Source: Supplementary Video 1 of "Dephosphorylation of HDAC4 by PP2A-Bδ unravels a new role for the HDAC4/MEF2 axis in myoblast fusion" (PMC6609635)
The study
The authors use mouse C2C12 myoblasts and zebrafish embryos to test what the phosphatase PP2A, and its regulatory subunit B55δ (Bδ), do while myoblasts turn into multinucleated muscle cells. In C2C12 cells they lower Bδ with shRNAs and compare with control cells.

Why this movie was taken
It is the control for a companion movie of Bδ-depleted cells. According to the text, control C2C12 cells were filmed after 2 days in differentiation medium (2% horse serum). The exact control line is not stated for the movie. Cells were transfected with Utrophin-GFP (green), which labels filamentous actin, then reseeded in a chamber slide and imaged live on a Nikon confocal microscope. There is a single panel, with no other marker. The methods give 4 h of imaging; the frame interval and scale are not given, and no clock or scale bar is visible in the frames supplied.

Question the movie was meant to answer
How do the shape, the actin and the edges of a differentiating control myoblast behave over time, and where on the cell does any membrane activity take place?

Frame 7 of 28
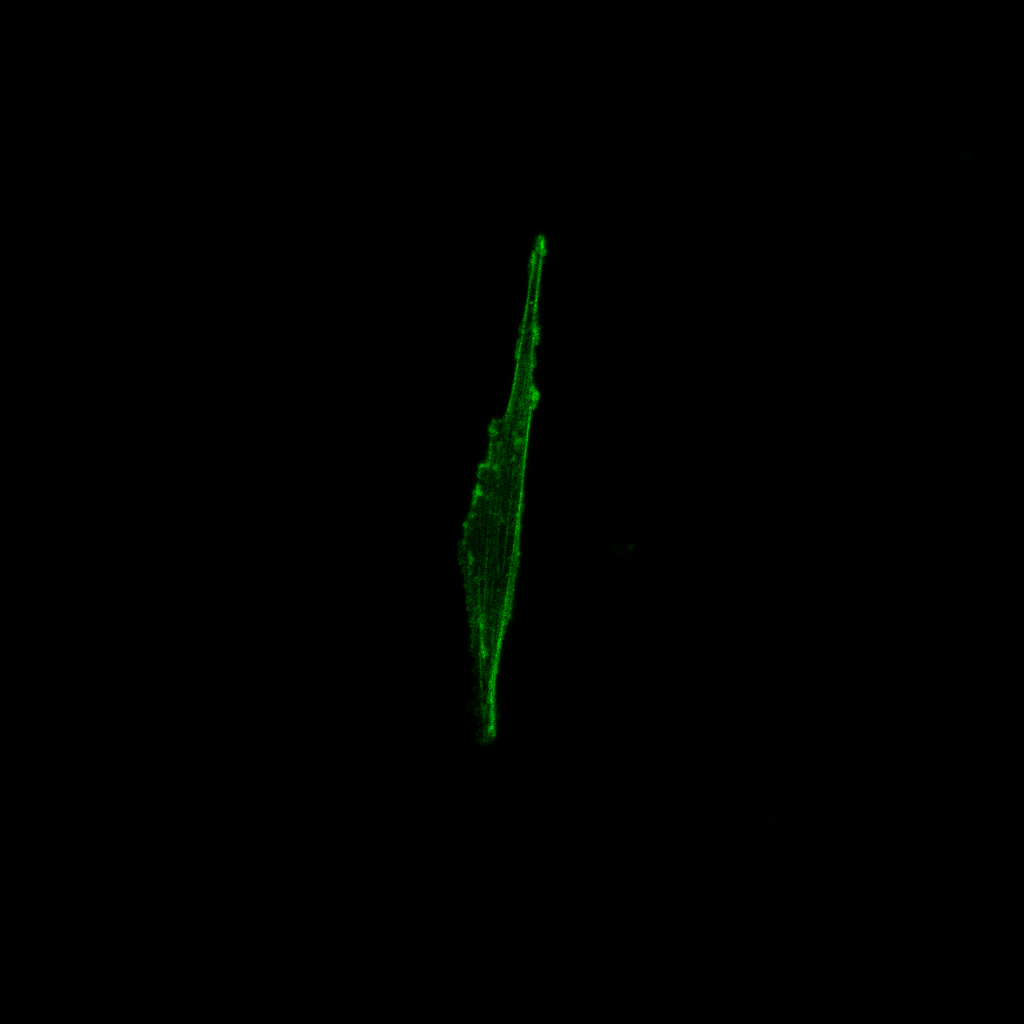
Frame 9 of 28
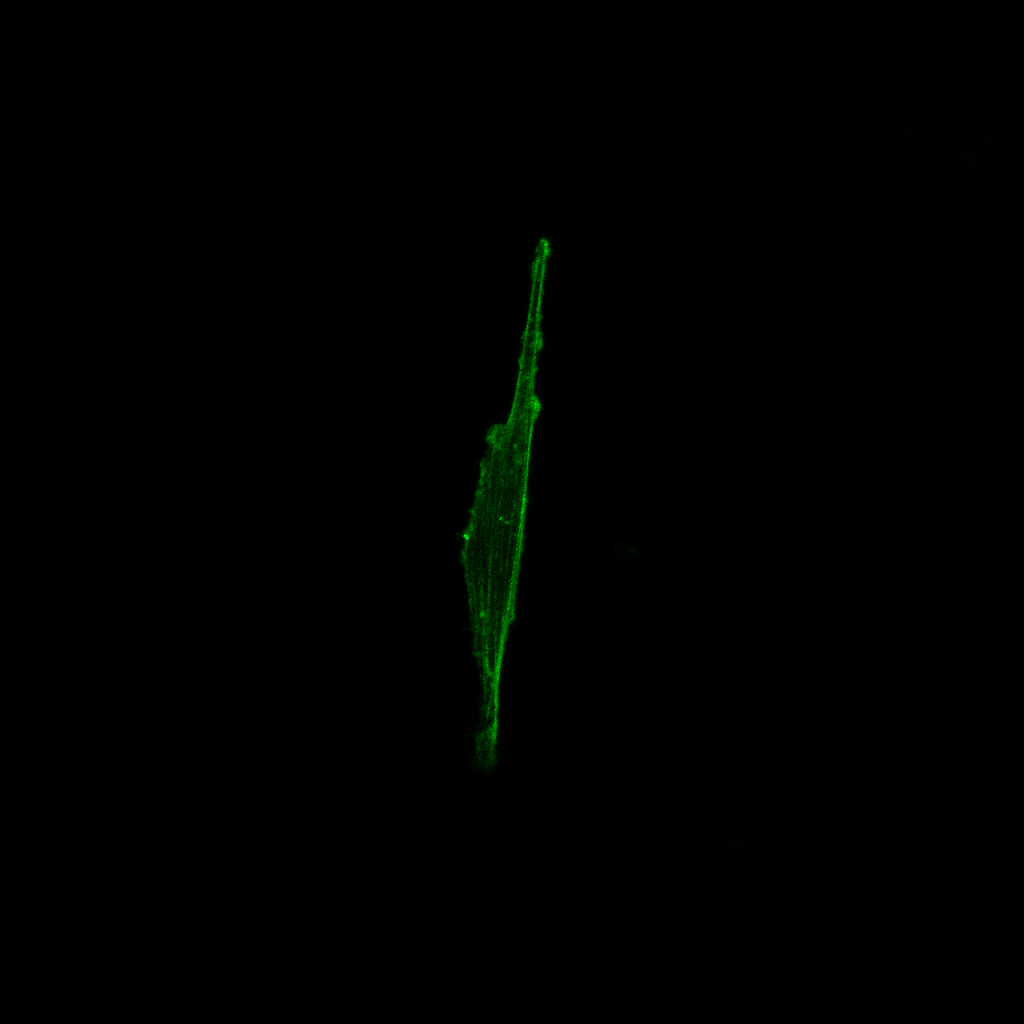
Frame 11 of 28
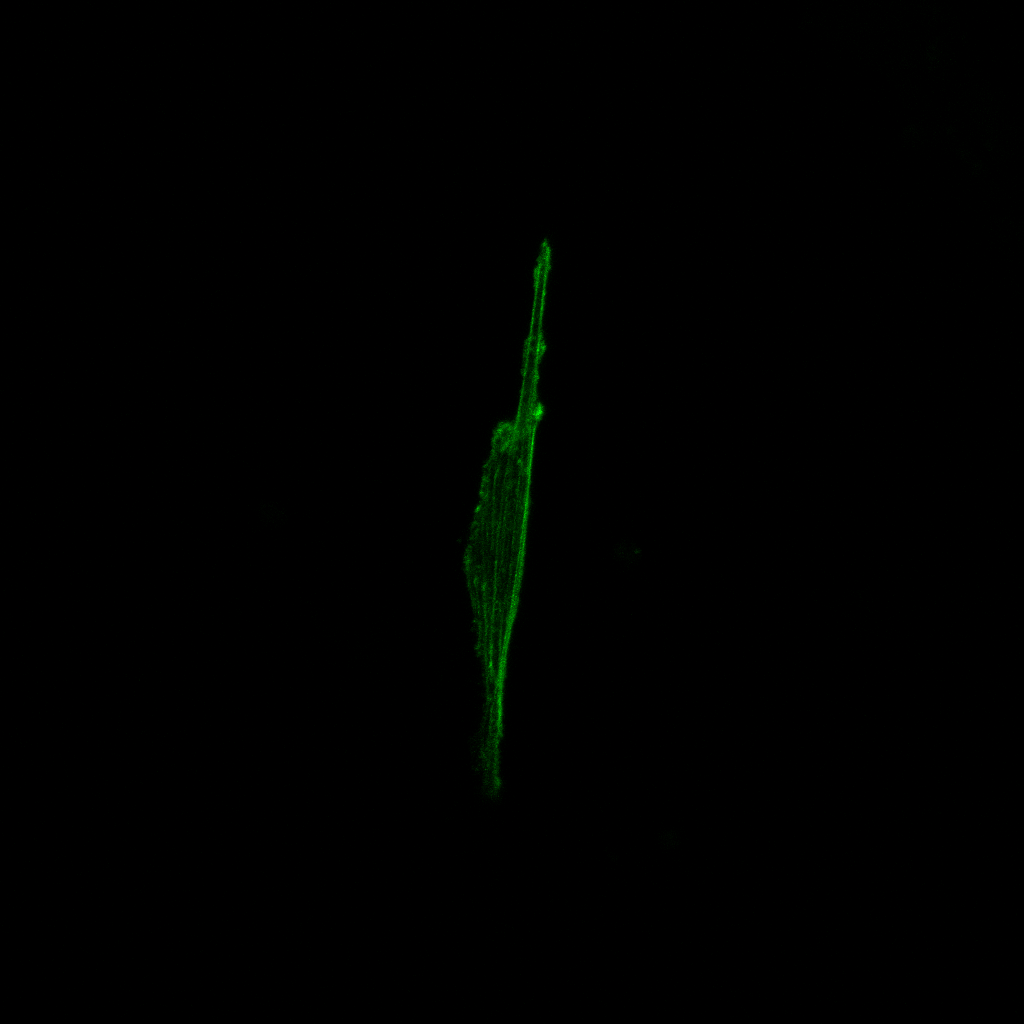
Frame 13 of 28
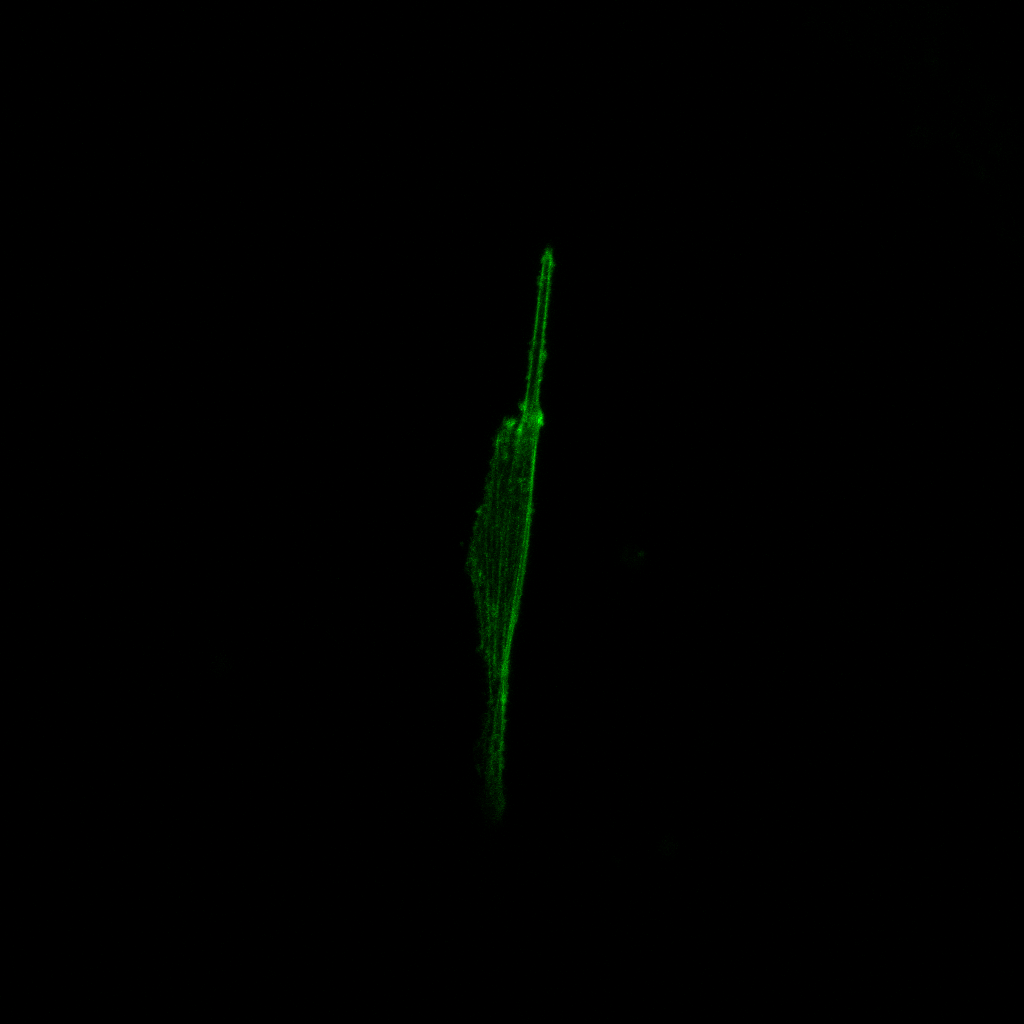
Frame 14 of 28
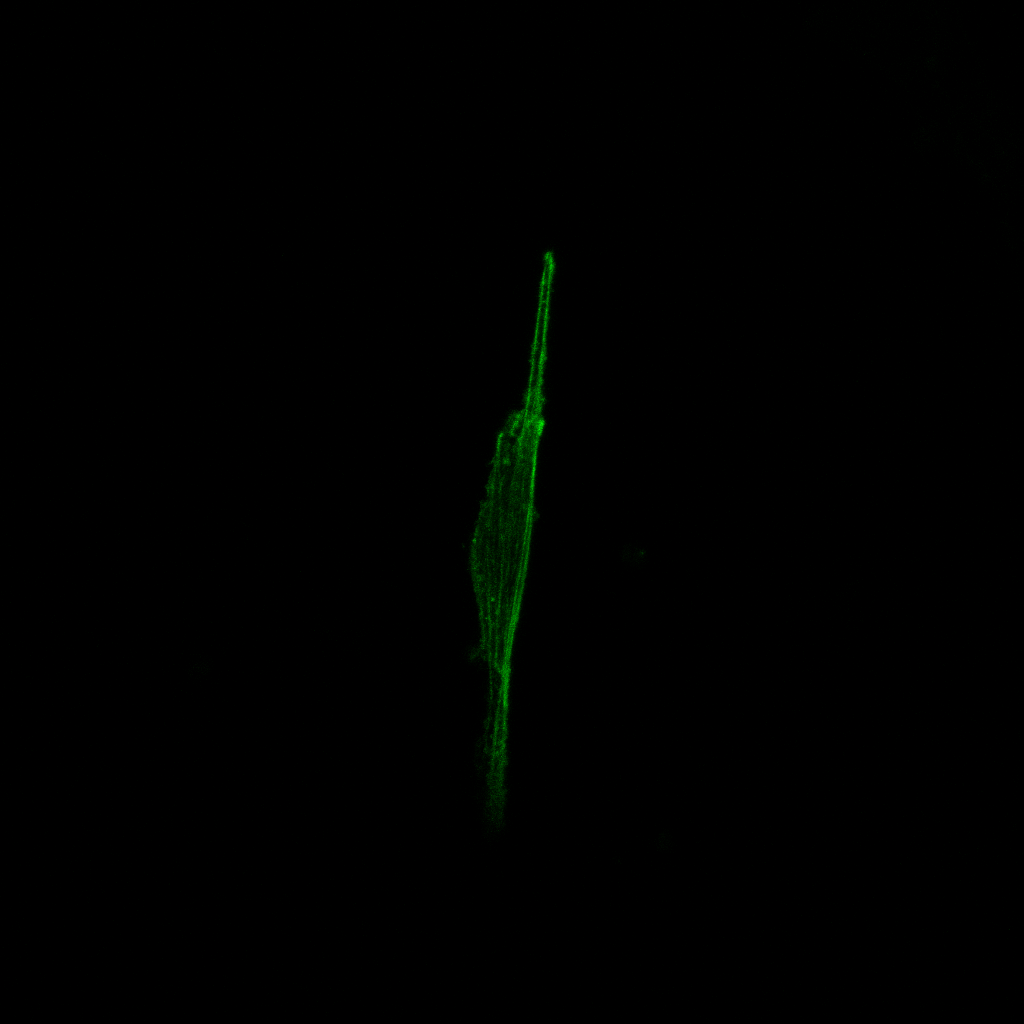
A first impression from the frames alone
Arm tip seems to stick while the rest of the arm is drawn toward the body, then slips. Seen in frames: hand readings against the faint reference spot suggest three phases. The tip creeps toward the body in frames 1–7, holds nearly still in frames 7–11, then slips again in frames 11–14. During the hold, both arm lobes keep moving toward the body, so the tip-to-lobe distance grows by several percent. From frame 11 that distance is steady and tip and lobes move together. Inference: the tip may be a loaded anchor, with the arm stretching until adhesion yields. This refines the notes, which describe only a slide as one piece. Tip slip also begins before the far end advances, so the advance cannot have started it. The shifts are only a few image pixels and come from one cell.

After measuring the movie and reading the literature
Cell's tail end lags, then follows
In one control muscle-precursor cell (one event), the tip of a narrow arm almost stops while the rest of the arm moves toward the cell body, so the arm lengthens by about 6%, and then the tip follows; this fits the usual tail behaviour of a crawling cell, but its cause was not tested.

The cause of this event is untested: the movie has one channel, one cell and one event, with no adhesion, force or myosin signal and no repeat. What follows separates what is seen from what is inferred.

The cell is a long control myoblast with a narrow arm at the top and an advancing end at the bottom. Only 14 of 28 frames hold full images. The first reader saw the arm's tip hold in frames 7–11 while two lobes kept moving toward the body, after which the tip followed. This is in the pixels, once in one cell.

The field drifts, and the reader's reference spot turns on the round object that carries it. The centre of that object agrees with a second speck from frame 5, but not before. Between frames 7 and 11 the outer tip moved 1–2 px, the lobes 9 and 11. Between 11 and 14 the tip moved 8–9 px, or perhaps 6 by a mark close to the cell. The strongest evidence needs no reference: tip-to-base-lobe distance is flat near 166 px to frame 7, climbs to 175 px by frame 10, and stays there. Not all measures give so clean a hold. The bright cap moves 3.5–4 px and a larger tip patch 5.5 px over frames 7–11. All agree on near-stillness only in frames 7–9, and a fainter point stays ahead in frames 10–11.

Where does the arm lengthen? I first reported that nearly all of it was distal. A finer test with artificial controls went against that: in frames 7–9 displacement rises gradually from tip to base, as in even stretching. The pattern is noisy, and the lobe-to-lobe distance is uneven, so it stays unresolved. After frame 11, shaft tracking fails, so joint slip rests on tip and lobes.

The reader argued that the far end could not have started the slip. The far end begins to advance in frames 7–8, as the arm begins to lengthen, and the main slip comes later. The earlier creep is shared with both lobes and partly with the far end, and is poorly referenced.

The likeliest explanation (inference, about 70%) is the familiar crawling cycle: body moves off, rear holds, tail lengthens, attachment yields. Passive drag and active contraction cannot be told apart, and one release is not stick-slip.

The paper says only that remodelling is mostly at the tips; the figures opened and the supplement do not analyse the arm. Rear hold and tail release are known in other cells, and elongated C2C12 cells pull hardest at their ends. The knockdown movie has no comparable arm. This is a real, ordinary event with modest interest.

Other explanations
1. A small protrusion or thin remnant at the outer tip hides retraction of the tail proper (about 15% as the main cause; likely contributes in f10–11). For: pointed, faint tip in f10–11; cap +3.5 to +4 and larger patch +5.5 px against edge +1–2 px. Against: in f7–9 cap and edge are both nearly still while the base lobe moves 7.8 px.
2. Lobes slide along the arm surface, or cortical actin flows bodyward, without real lengthening (about 12%). For: lobes change shape, the upper one fades, and a graded displacement could also be graded flow; all marks are F-actin marks. Against: both lobes and shaft patches move in one ordered gradient in f7–9, and the change is kept after f10.
3. Drift, focus or tracking artefact (about 3%). Against: the tip-lobe distance is free of drift, changes by 9 px against about 0.2 px tracker noise, and agrees at all thresholds.
4. Active contraction of the arm by myosin II instead of drag by the advancing body: a rival for the source of the pull; cannot be separated here.

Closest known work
Nearest opened: PMC11062138 (passages), a review of mesenchymal migration on lanes: stick-slip friction, front and rear coupled as by a spring, rear oscillations of 10–60 min. Same: rear adhesion cycles and elastic coupling. Differs: patterned lanes, other cells, repeated events. It cites Hennig 2020 (PMC6941913, stick-slip of adhesion in mesenchymal cells on lines), which I tried to open but was not available.
PMC10881163 (passages): fibroblasts show irregular, abrupt retraction of a narrow trailing edge, often apparently passive through release of adhesions. Same kind of event, other cells.
PMC7380942 (passages): rear detachment and adhesion-retraction cycles tied to Rac1/RhoA waves. Same sequence, other cells and readout.
PMC6820726 (passages): C2C12 cells exert their greatest traction at their extremities. Supports a loaded tip; no migration or slip.
PMC3523968 (abstract only): theory with tail held while the front advances, then detachment.
PMC10027452 could not be opened.
Left as new: only one example in a differentiating C2C12 myoblast, with the displacement measured along the arm.

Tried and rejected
Distal-only lengthening (my first version): rejected by smaller patches and artificial controls. Bright reference point as fixed mark: it turns on its object. Neighbour cell as reference: moves by about 45 px. First registration script failed on a library option. Patch tracking from frame 1: correlation falls to 0.59. Low-arm patch: reverses from 383.5 to 373.5 in f12–14, a tracking failure. Shaft patches in f4–7 and f11–14: directions disagree, not used. Sub-tip lobe (about +6 px in f7–11) and right-cap centroids: noisy, loose support only. Margin speck: unreliable at frame 9, used only to check late drift. Physical speeds: no scale or interval. Knockdown tail tracking: window cut the tip, discarded.

